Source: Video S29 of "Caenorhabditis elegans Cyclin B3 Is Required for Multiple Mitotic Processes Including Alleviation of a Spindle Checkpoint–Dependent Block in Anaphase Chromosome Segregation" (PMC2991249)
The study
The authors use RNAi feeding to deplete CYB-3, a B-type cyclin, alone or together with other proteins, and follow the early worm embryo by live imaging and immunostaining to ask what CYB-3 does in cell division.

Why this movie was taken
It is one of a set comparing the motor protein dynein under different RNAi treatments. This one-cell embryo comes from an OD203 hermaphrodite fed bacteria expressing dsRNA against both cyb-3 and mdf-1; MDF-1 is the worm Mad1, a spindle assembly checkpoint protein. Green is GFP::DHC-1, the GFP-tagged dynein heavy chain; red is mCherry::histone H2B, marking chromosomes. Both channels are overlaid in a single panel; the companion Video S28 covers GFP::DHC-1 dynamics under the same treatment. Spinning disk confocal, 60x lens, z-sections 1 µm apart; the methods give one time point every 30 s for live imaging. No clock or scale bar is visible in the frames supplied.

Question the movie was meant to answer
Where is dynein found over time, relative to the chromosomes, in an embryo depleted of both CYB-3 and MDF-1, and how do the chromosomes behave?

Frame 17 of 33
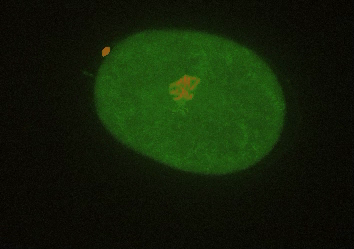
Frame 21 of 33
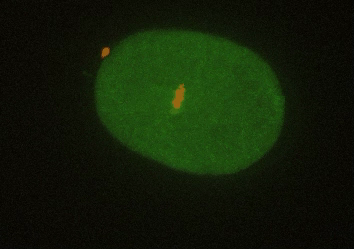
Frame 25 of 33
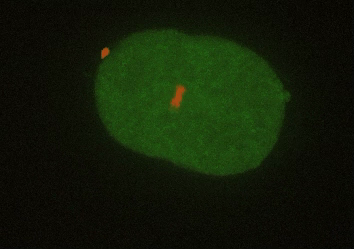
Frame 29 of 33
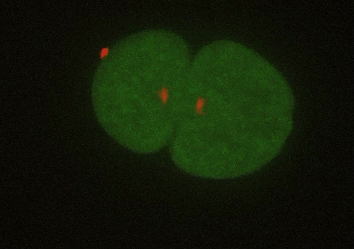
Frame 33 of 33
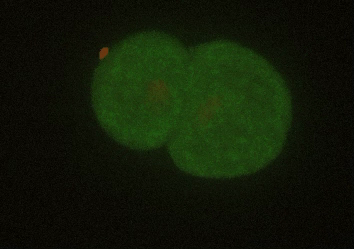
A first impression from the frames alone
Dynein loss and furrow onset both come before visible sister separation. In frame 25 dynein on the plate drops sharply (earlier measurement: about 1.25 to 1.1 times cytoplasm) and the cortex indents on opposite sides, yet H2B is still one, slightly broadened plate. Two sets appear only in frame 26. In wild type, anaphase normally comes before furrowing. Inference: one mitotic-exit signal, such as falling CDK1 activity, may release dynein and license the furrow while cohesin removal or sister movement lags when CYB-3 is depleted. The order rests on one 30 s interval, and a tilted plate could hide early separation.

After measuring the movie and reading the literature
Furrow starts one frame before sister chromosomes part
In one of two worm embryos lacking cyclin B3 and the checkpoint protein Mad1, the cell starts to pinch one 30-second frame before the chromosomes visibly split, just as the motor dynein leaves them; in the other embryo the chromosomes split one frame before the pinch.

The decisive tests could not be run: there is no faster imaging, no second double-RNAi dynein embryo, and no cohesin or CDK1 readout. The furrow-first order holds in 1 of 2 double-RNAi embryos.

The first reader's description of this embryo is in the pixels. Plate dynein falls from 1.20-1.23 to 1.01-1.08 times its surroundings between frames 24 and 25, in both exports of the embryo. Small notches, about 3 px, appear on opposite sides in frame 25 and deepen at nearly the same positions. The histone signal in frame 25 is one peak, no wider than in earlier metaphase frames; two sets appear in frame 26. Two corrections: dynein has been declining since frame 20, and the plate is not measurably broadened.

The other double-RNAi embryo, S10, shows two sets at frame 34 and a notch at frame 35. In S29 itself the sisters cover 17.8 px in the first interval and 9.2 px in the next, much like the control (16.0, 9.2), so anaphase starts very near frame 25. The true gap may be seconds, and green and red may not have been exposed together.

What holds better is a shortened lag: -1 and +1 frame in 2 of 2 doubles, about +2 in 2 of 2 controls, although a faint control notch could be read at +1. From envelope breakdown, S29 delays separation from 5 to 12 frames but the furrow only from 7 to 11, so the furrow is late too. The one cyb-3 embryo furrows about ten frames after breakdown without anaphase. The furrow therefore does not need separation. The paper's plot agrees: metaphase is longer in the double while metaphase-to-centrosome breakdown is constant. Why is untested.

A single signal releasing dynein and licensing the furrow does poorly. In the cyb-3 embryo (1 of 1) the furrow ingresses while plate dynein stays at 1.13-1.37 through frame 31. Mad1 is still present there, so this is not a clean refutation. Early loss of kinetochore dynein machinery is normal: Spindly is near 30% of peak at anaphase onset in control zygotes, though my own control ratios could not show dynein loss a frame ahead.

The paper states the dynein half ('disappeared just prior to anaphase initiation') and shows it in Fig. 5C. It reports furrowing over an unseparated plate in cyb-3(RNAi) and discusses uncoupling. Only the furrow timing in the double is left as new: a small case of a known uncoupling, in two embryos that disagree in order.

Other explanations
1. Sampling alone: anaphase begins between frames 25 and 26, or just before 25 below resolution (about 70% that the true gap is under 20 s; compatible with the main reading). For: 17.8 px in the first interval then 9.2 px, as in control S21 (16.0 then 9.2); channels may have been exposed in sequence, with outline and dynein read in green and sisters in red. Against: no broadening in frame 25.
2. One signal (falling CDK1) releases dynein and licenses the furrow (first reader; about 10%). Against: in S27 (1 of 1) the furrow forms at frame 19 while plate dynein stays at 1.13-1.37 of its surround through frame 31; the low value, 1.13, is one frame (24) and it recovers to 1.32 in frame 25. Caveat: S27 still has MDF-1, so an active checkpoint could hold dynein against such a signal. CDK1 was not measured.
3. Residual cohesion or slow sister movement (about 10%). Untested. Sister speed once moving is like control.
4. Tilted plate or focus change hides a split (about 10%). Plate length and intensity are stable in frames 23-25; full z-stacks are not available.
5. Pseudocleavage or a neighbour pressing (<3%): these notches are new and complete division.

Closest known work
Nearest: PMC2991249 (source; opened): same dynein loss before anaphase; furrow without anaphase in cyb-3 alone. Left as new: only the furrow/anaphase timing in the double. PMC5818066 (NudE; opened passages): in control C. elegans zygotes kinetochore Spindly and ROD-1 fall to about 30% of peak by anaphase onset at 200 s after NEBD; adaptors rather than dynein itself were followed over time, and no furrow. PMC3411242 (CYB-3 dosage, mdf-1; opened, keyword passages): more CYB-3 makes anaphase timing variable and it restates the cyb-3(RNAi) block; no furrow data in the passages. PMC4171520 (protease-dead separase; opened, keyword passages): nothing on furrow onset before separation found. Not opened, abstracts only: PMC5993333 (fission yeast: septum and furrow start in early anaphase, independent of mitosis completion), PMC2680336 (human Plk1: cytokinesis starts in parallel with anaphase onset).

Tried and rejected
Whole-outline solidity as furrow onset: falls only from 0.986 to 0.982 at frame 25, and 0.985 already occurs at frame 23, too weak alone; local notch position and growth used instead. Plate broadening as early separation: within metaphase range. Dynein-versus-separation order in S21 and S25 by plate/ring ratio: spindle dynein and histone bleed-through mix, and the values (S21 1.03 at frame 16, 1.11 at 17; S25 1.02 at frame 5, 0.90 at 6) do not show loss a frame ahead, so a frame-early loss in controls was not shown. Furrow in S21, S25 and S27 was read by eye because neighbouring tissue prevented outline measurement.

